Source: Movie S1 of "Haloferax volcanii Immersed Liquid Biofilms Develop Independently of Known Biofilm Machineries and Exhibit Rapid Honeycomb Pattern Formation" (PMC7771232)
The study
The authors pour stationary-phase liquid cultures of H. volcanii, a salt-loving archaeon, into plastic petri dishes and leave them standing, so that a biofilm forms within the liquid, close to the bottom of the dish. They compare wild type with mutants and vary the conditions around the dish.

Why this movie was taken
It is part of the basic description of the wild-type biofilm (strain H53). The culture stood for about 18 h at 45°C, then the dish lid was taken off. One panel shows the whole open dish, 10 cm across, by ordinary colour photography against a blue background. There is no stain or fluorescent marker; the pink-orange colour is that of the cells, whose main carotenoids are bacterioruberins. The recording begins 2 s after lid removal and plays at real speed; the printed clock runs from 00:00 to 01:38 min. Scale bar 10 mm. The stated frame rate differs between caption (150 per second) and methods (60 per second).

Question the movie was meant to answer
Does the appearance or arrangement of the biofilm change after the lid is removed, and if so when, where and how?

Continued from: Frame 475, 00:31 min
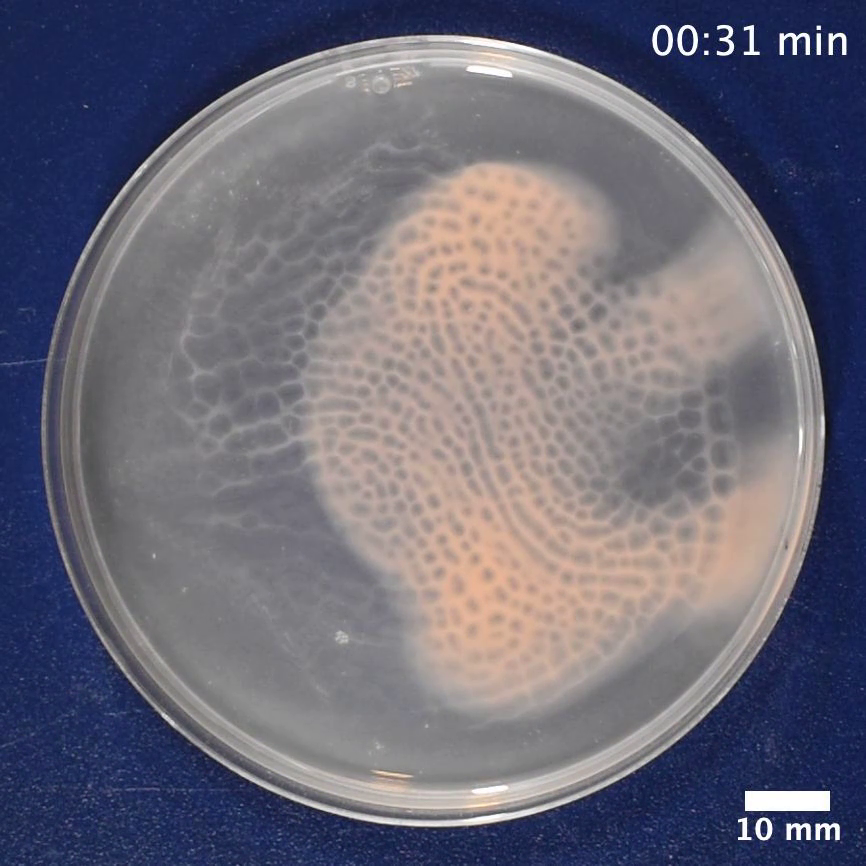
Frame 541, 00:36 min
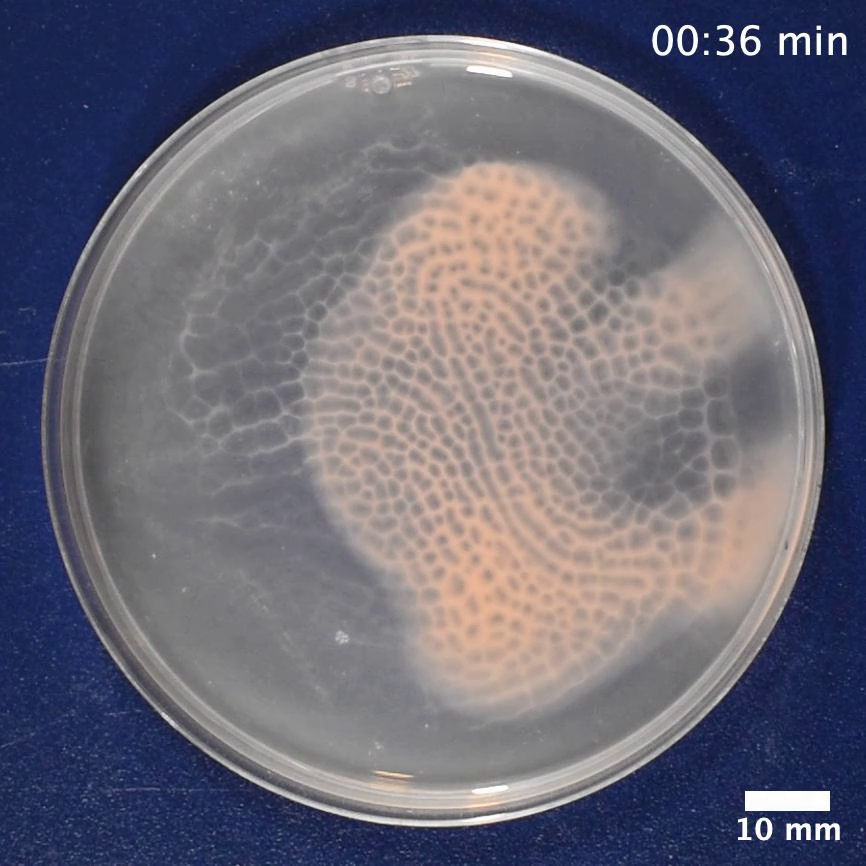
The biofilm is now mainly sharpening its honeycomb. Clearings and furrows stay where they formed while cells keep leaving them, so the walls between become narrower and better defined, most clearly in the veil, around the cell-poor gap and in the sparse net. In both dense lobes broad walls remain, probably because more cells must be pushed into the same space. Pattern is still being added at the edges: clearings deepen toward the hooked lobe's tip, and they become clearer along both arms toward the side wall, though the ends beside the wall stay smooth, perhaps because the wall damps flow there.

Change is gradual and slower than the first burst. Fixed positions with thinning walls suggest steady circulation cells, each sweeping *Haloferax* to its borders, and fit the sinking-brine explanation, though cooling and evaporation cannot be separated here. The outer margins still hold to within a few tenths of a millimetre, so local redistribution remains the better reading than loss of cells.

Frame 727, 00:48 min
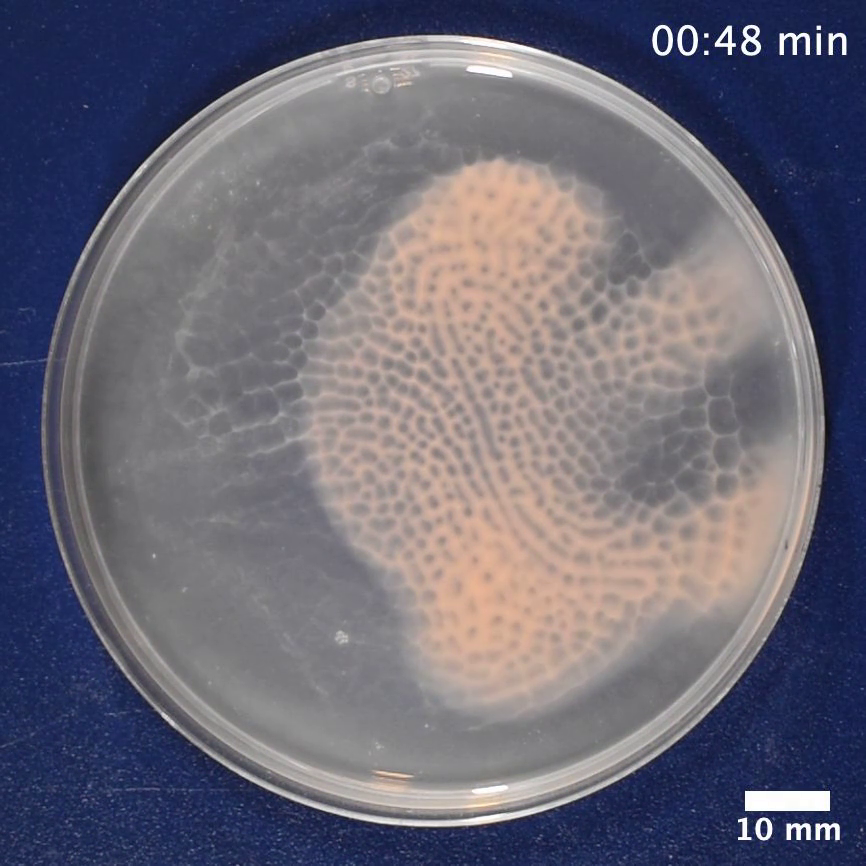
The biofilm enters a mixed phase: the honeycomb still spreads at its edges but starts to blur where it is older or denser. Along the hook's outer margin and in the inlet beside the neighbouring arm, cells now border new thin-walled clearings. Clearings also advance along both arms toward the side wall, so the wall delayed patterning more than it prevented it. In the two dense lobes, however, the clearings gradually shrink and lose contrast as pigment closes in, and walls in the sparse net become fainter and more broken. The veil's furrows hardly move.

This gradual softening suggests that cells are no longer simply packed into walls. Liquid rising between sinking plumes probably lifts them and spreads them back over the clearings, which from above would look like filling; weakening flow could look similar. Depth is not visible, so these remain guesses. The broad outline persists, with no sign of wholesale cell loss.

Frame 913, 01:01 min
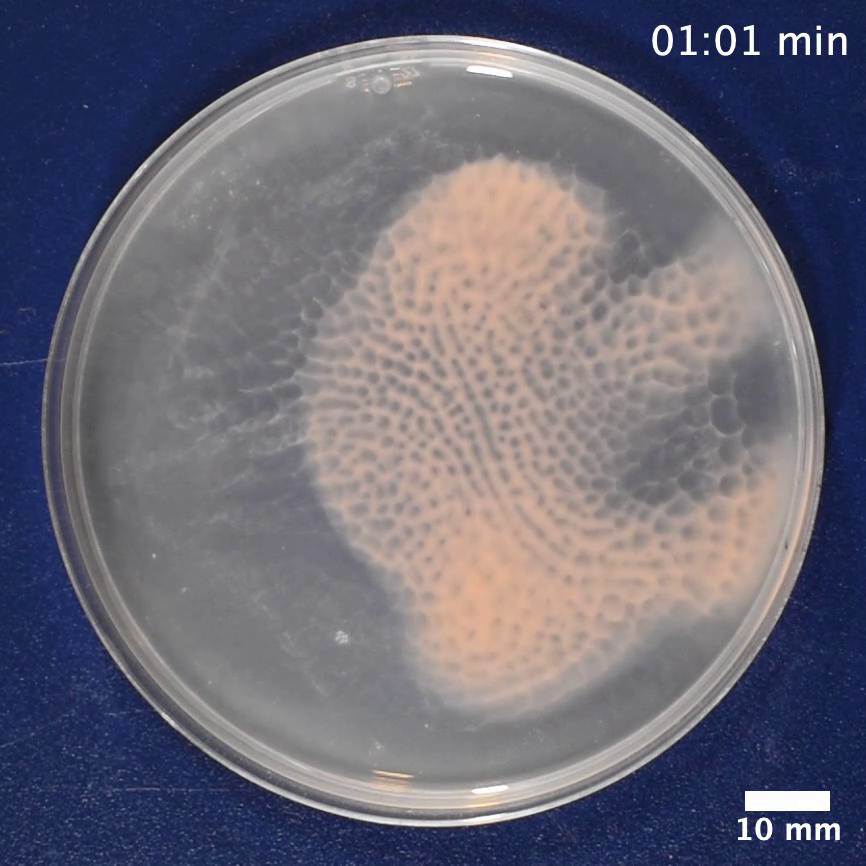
The biofilm is now losing its honeycomb faster than it gains new pattern, and cells are being smeared away from the dish centre. In both dense lobes cells close over the clearings, leaving small faint dots and an almost smooth centre in the lobe away from the hook. In the hooked lobe the old furrows give way to pale streaks that fan outward, and its rim becomes scalloped, with points reaching about half a millimetre or more beyond the starting margin. In the sparse half the net breaks into short, frayed wisps, and walls inside the cell-poor gap blur. The veil's furrows persist but narrow and soften. Only near the side wall does patterning still progress, as clearings widen in the arm nearer the hook.

This is too fast for swimming or diffusion to refill millimetre-scale clearings, so liquid is probably still carrying cells, with upflow at the walls lifting them and spreading them over the openings. The outward streaks could be lifted sheets of cells seen at a slant by a camera above the centre, or real outward flow higher in the liquid. Elastic recoil of a cohesive matrix would not readily make such points.

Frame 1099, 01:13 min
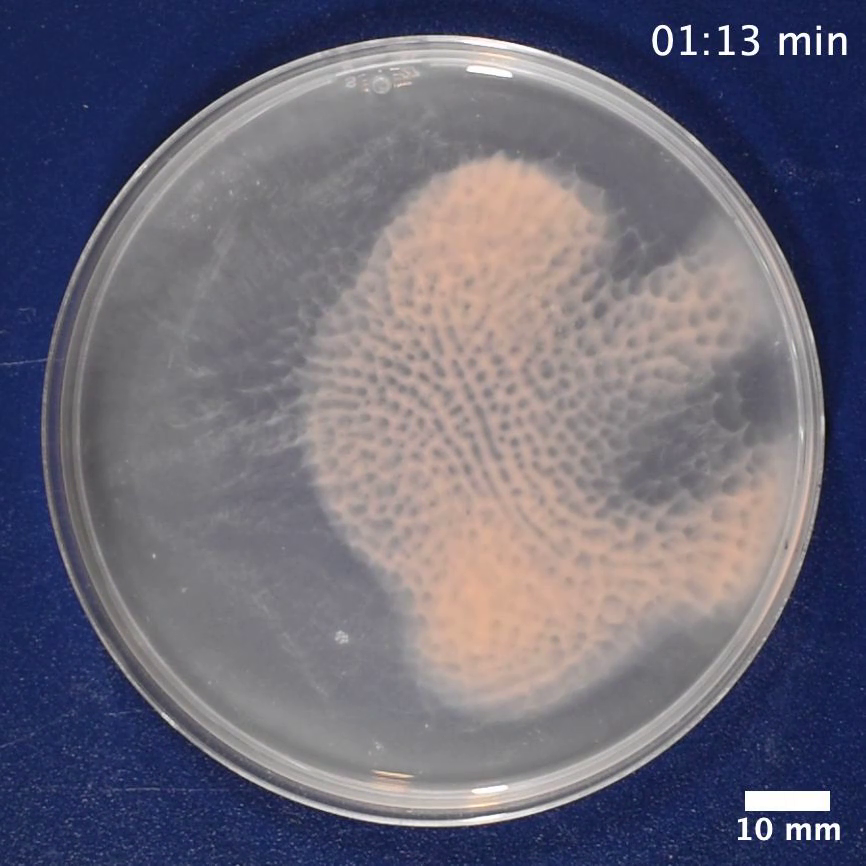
The cells are still being remixed and the honeycomb keeps fading, slowly and steadily with no new burst. In the dense lobe away from the hook, cells have closed over nearly all the central clearings, and the hooked lobe has smoothed across its crest into faint streaks pointing away from the dish centre. Within the cell-poor gap, the thin walls that ringed the large clearings near the side wall dissolve into haze, so cells are leaving the walls as well as entering clearings. That weakens simple matrix recoil as the explanation and favours liquid carrying cells off the walls, probably upward and then across.

The arm nearer the hook, the last to pattern, keeps its clearings as deep as before, but they become shaded on one side, perhaps because their walls are being tilted or sheared. The veil's furrows last longest: about nine in ten of its clearings still lie where they formed, against about three in ten in the hooked lobe. The circulation set up at the start therefore probably survives in the veil while the lobes are being overwritten. The hooked lobe's rim points creep slightly farther out, but the broad outline holds, so mixing remains local.

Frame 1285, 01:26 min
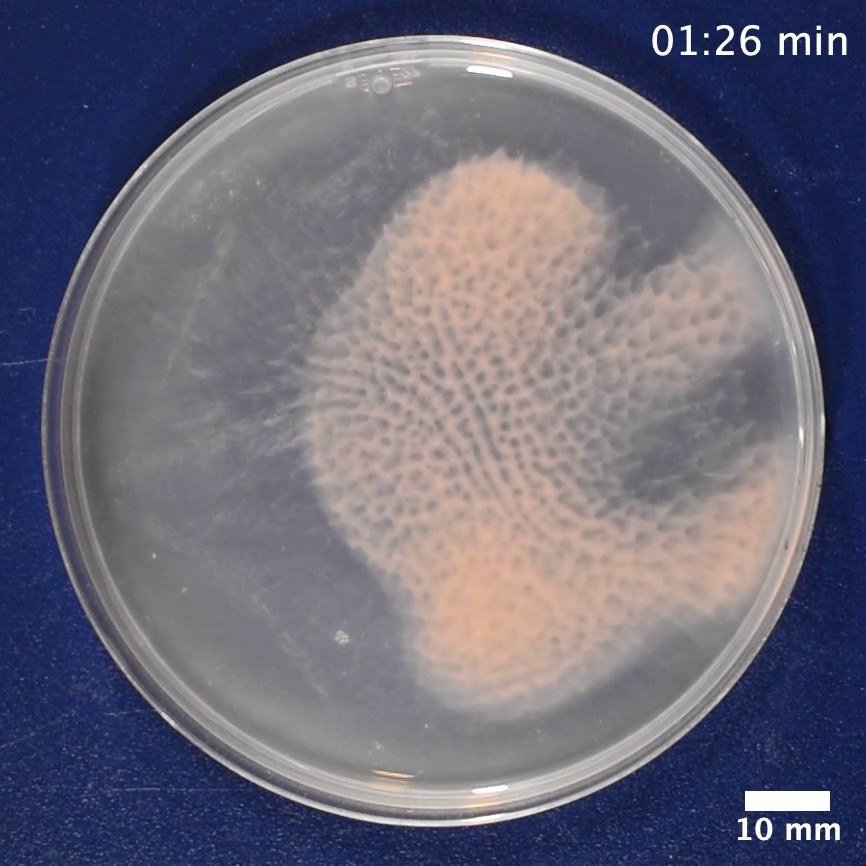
The biofilm is mostly still losing its honeycomb, but cells in the hooked lobe are being cleared into spots again. Fine, closely spaced clearings emerge through the middle of that lobe, mostly before about 01:22, while its crest stays pale and streaked. They lie about 1.7 mm apart, closer than the 1.9 mm of the first pattern, and only about a third coincide with old clearings, so most are probably new. Renewed clearing suggests that liquid is still sinking at least locally, and argues against flow simply dying away everywhere.

Elsewhere cells keep mixing back. In the cell-poor gap, the last walls around the large clearings by the side wall fray into streaks pointing away from the dish centre. In the arm nearer the hook, clearings shrink slightly as cells broaden the walls, and the other arm's clearings give way to similar outward streaks. The veil's furrows break into dots, and about a quarter of its sites shift, so the circulation there is probably becoming less ordered. The lobe away from the hook keeps only faint dots at its centre. The rim of the hooked lobe now carries points up to about a millimetre beyond its old margin, though the broad outline holds.

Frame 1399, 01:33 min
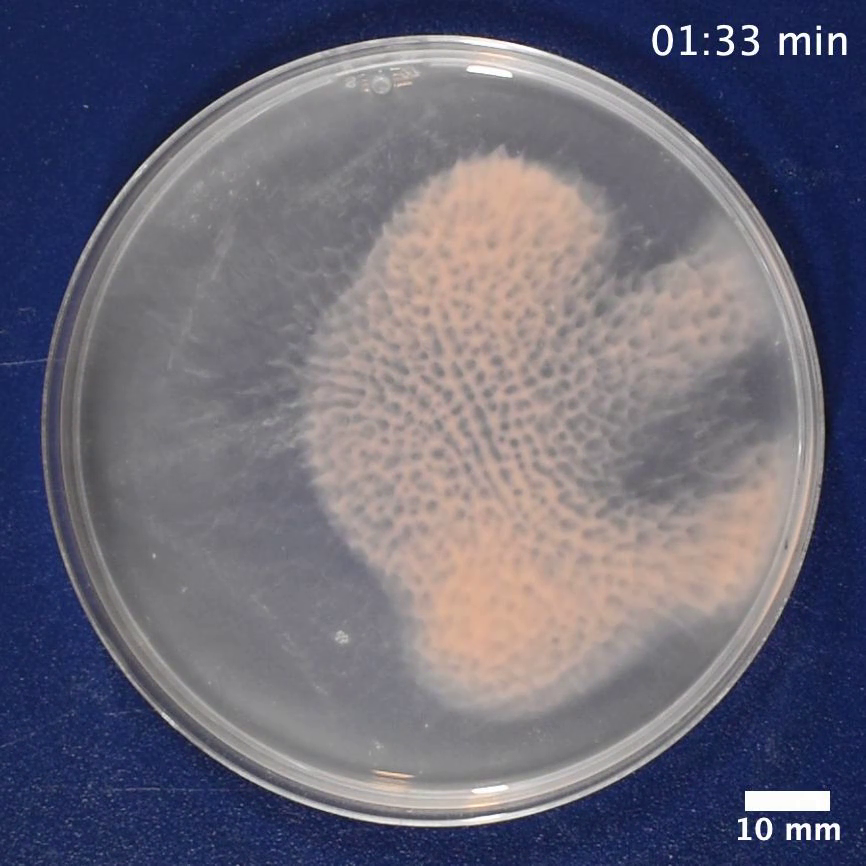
The cells are still being redistributed slowly, with no new burst, and the biofilm changes unevenly rather than fading as a whole. In the arm nearer the hook, clearings keep shrinking slightly as cells broaden the walls, and the other arm grows more evenly pigmented. Inside the cell-poor gap, the remaining wall fragments fade further into outward-pointing haze, and the wisps in the sparse half also grow fainter. The veil, by contrast, keeps its rows of small clearings nearly undiminished, and the fine clearings in the hooked lobe persist without clearly widening. Very faint clearings also show at the centre of the lobe away from the hook.

Most sites in the lobes, arms and veil hold their places over these seven seconds, so any continuing flow is slow or mostly vertical. Thinly populated regions are losing their walls most completely, probably because few cells remain to mark the flow once they are lifted and spread. Loss of visible pattern there therefore need not mean the liquid has stopped; weakening circulation remains possible. The broad outline still holds, consistent with local mixing.

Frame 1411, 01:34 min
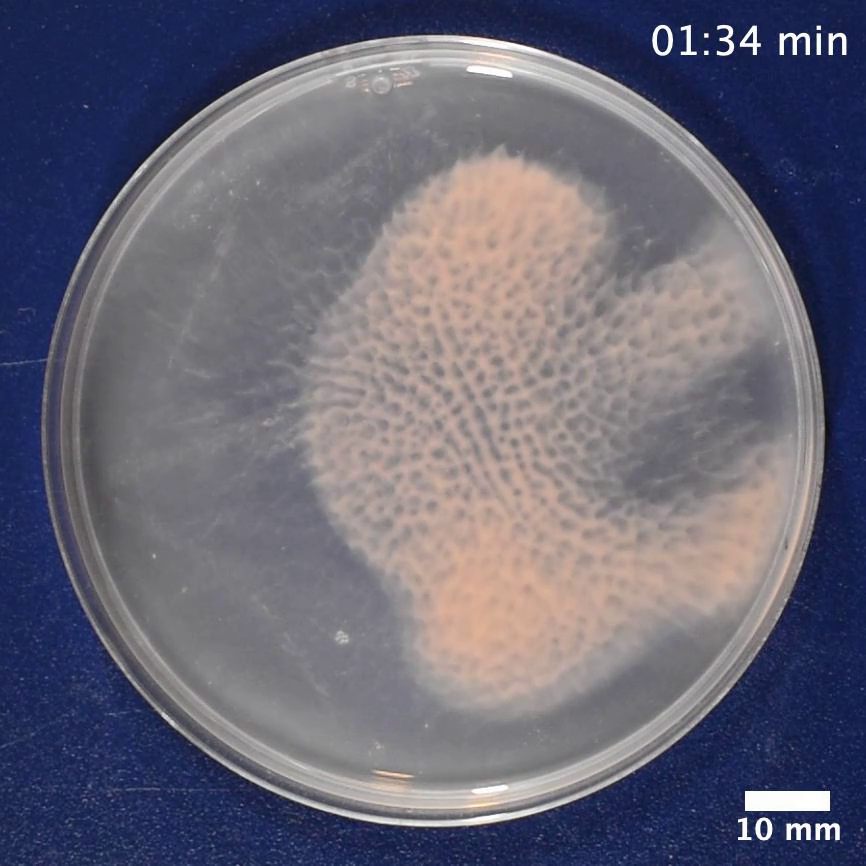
The biofilm did not visibly rearrange over this interval of about one second. Cells still border the same clearings in the veil and in the arm nearer the hook, the fine clearings in the hooked lobe persist, and the last wall fragments in the cell-poor gap remain as faint streaks. Small differences in wall crispness come and go with image sharpness, so they show neither renewed clearing nor a step in the fading.

This stillness puts the remixing on a scale of several seconds or more, unlike the rapid burst that made the honeycomb. The cells are not being carried sideways by more than a few tenths of a millimetre in this second, but that does not mean the liquid is at rest: slow circulation through fixed positions, or vertical movement, would look much the same from above. Whether the sinking plumes persist or are weakening remains open.

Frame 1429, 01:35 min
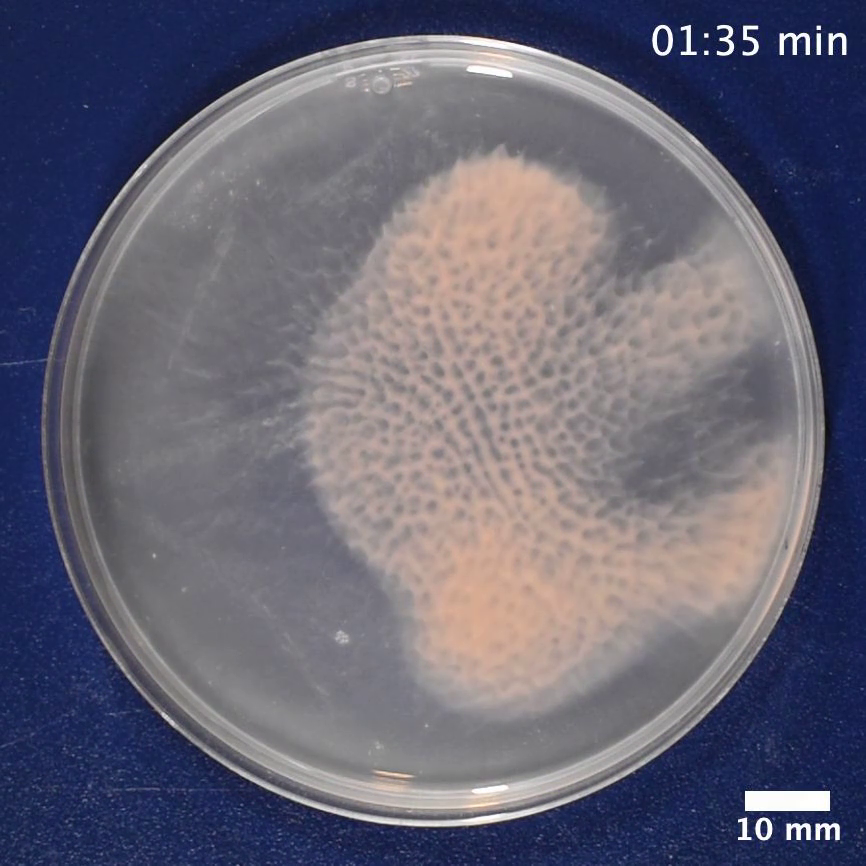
The biofilm did not visibly rearrange over this second. Cells still border the same furrows and clearings in the veil, and the arm nearer the hook and the frayed wall fragments in the cell-poor gap keep their places. The whole dish dims a little, the nearly cell-free liquid included, so this is a lighting change and not a change in bacterioruberin or cell density.

The lobe away from the hook carries small, faint clearings even near its centre throughout this second. They may mean that weak sinking flow still reaches the densest cells, as in the hooked lobe, or be shallow remnants that more cells have not quite filled; one second cannot decide. The steady positions are compatible with slow circulation through fixed sites or with nearly still liquid.

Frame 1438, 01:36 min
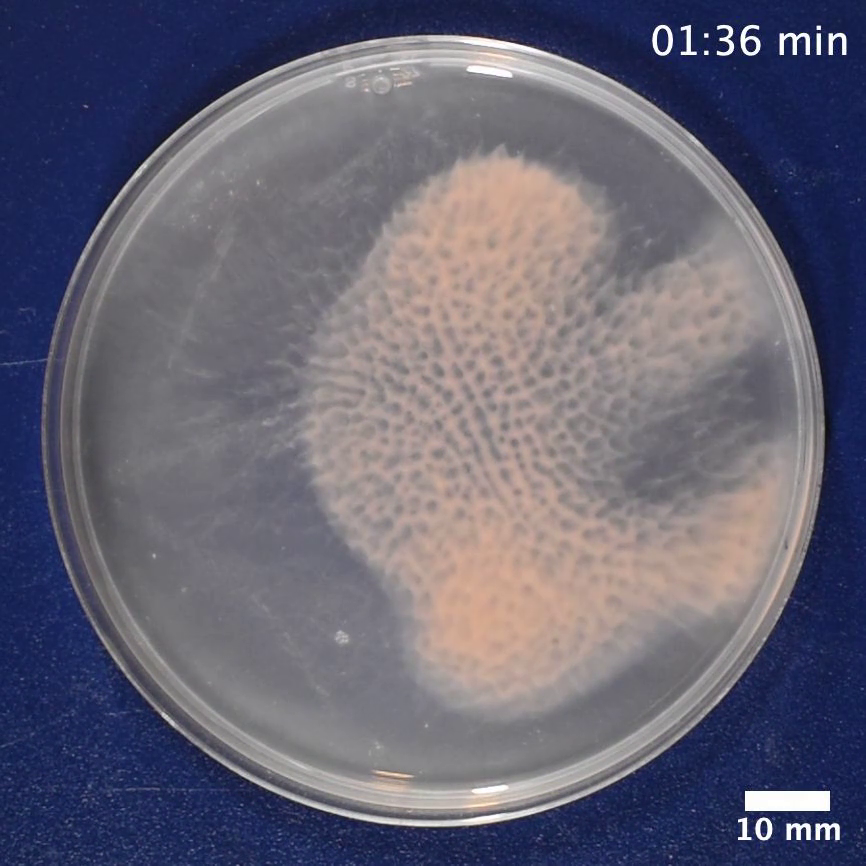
The biofilm did not visibly rearrange over this second. *Haloferax* cells still border the same furrows and rows of clearings in the veil, the fine clearings in the hooked lobe persist, and the frayed wall remnants in the cell-poor gap neither dissolve further nor regroup. The lobe away from the hook keeps its faint clearings, so they are a lasting feature at this stage, though they do not widen or deepen.

In the arm farther from the hook, cells lie in soft, elongated streaks that fan toward the side wall. Clearings and furrows without this fan-like order occupied the arm earlier, and similar outward streaks have appeared in the gap and the hooked lobe, so cells lifted or drawn away from the dish centre are a better explanation than streaks left from standing. More than a minute after the pattern first appeared, about half of the veil's original clearings still lie where they formed, but only about a fifth to two fifths do elsewhere. The pattern has been partly replaced over tens of seconds even though nothing moves visibly within one.

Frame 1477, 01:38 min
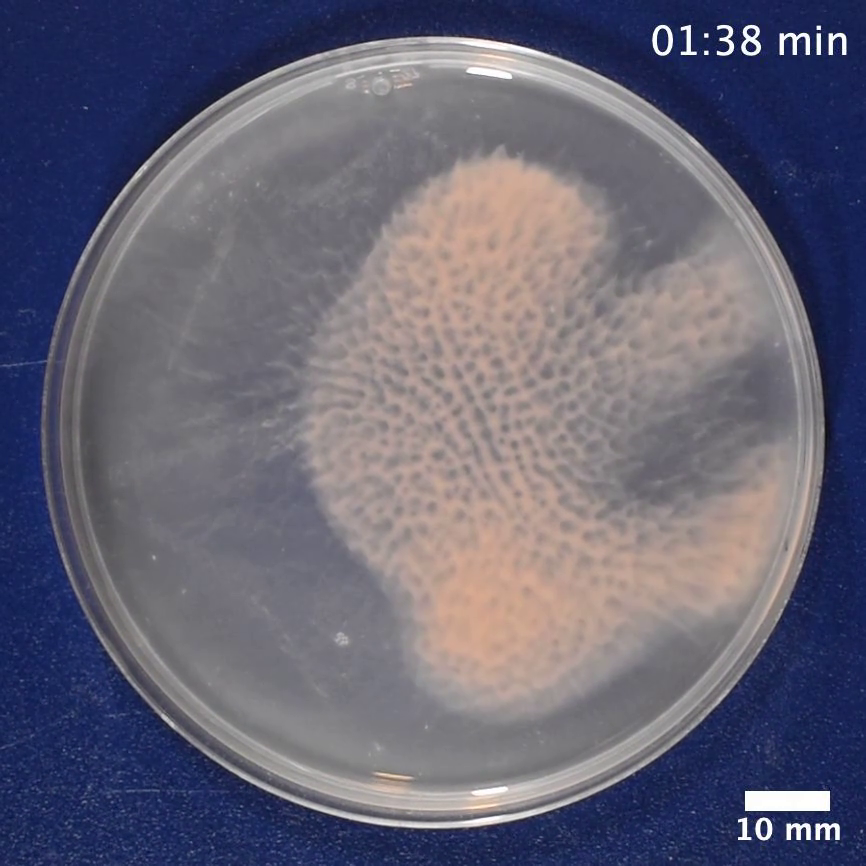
The biofilm did not visibly rearrange over these last two seconds. Cells still border the same furrows and clearings in the veil, both dense lobes keep their fine clearings, and the soft streaks in the arm farther from the hook neither lengthen nor drift toward the side wall. Slight changes in wall crispness come and go, so they mark no further mixing.

About 100 s after opening, the cells have therefore neither returned to their smooth starting layout nor kept the sharp honeycomb. They remain in a blurred pattern that keeps part of the first one in the veil, carries newer, finer clearings in the hooked lobe, and ends in outward-pointing streaks and rim points, all within nearly the same broad outline. This outcome fits liquid flow rearranging loosely held cells locally, probably driven by evaporation or cooling at the opened surface. Whether that flow is still circulating slowly or dying away cannot be told from above, and the movie does not test whether replacing the lid would reverse the pattern.

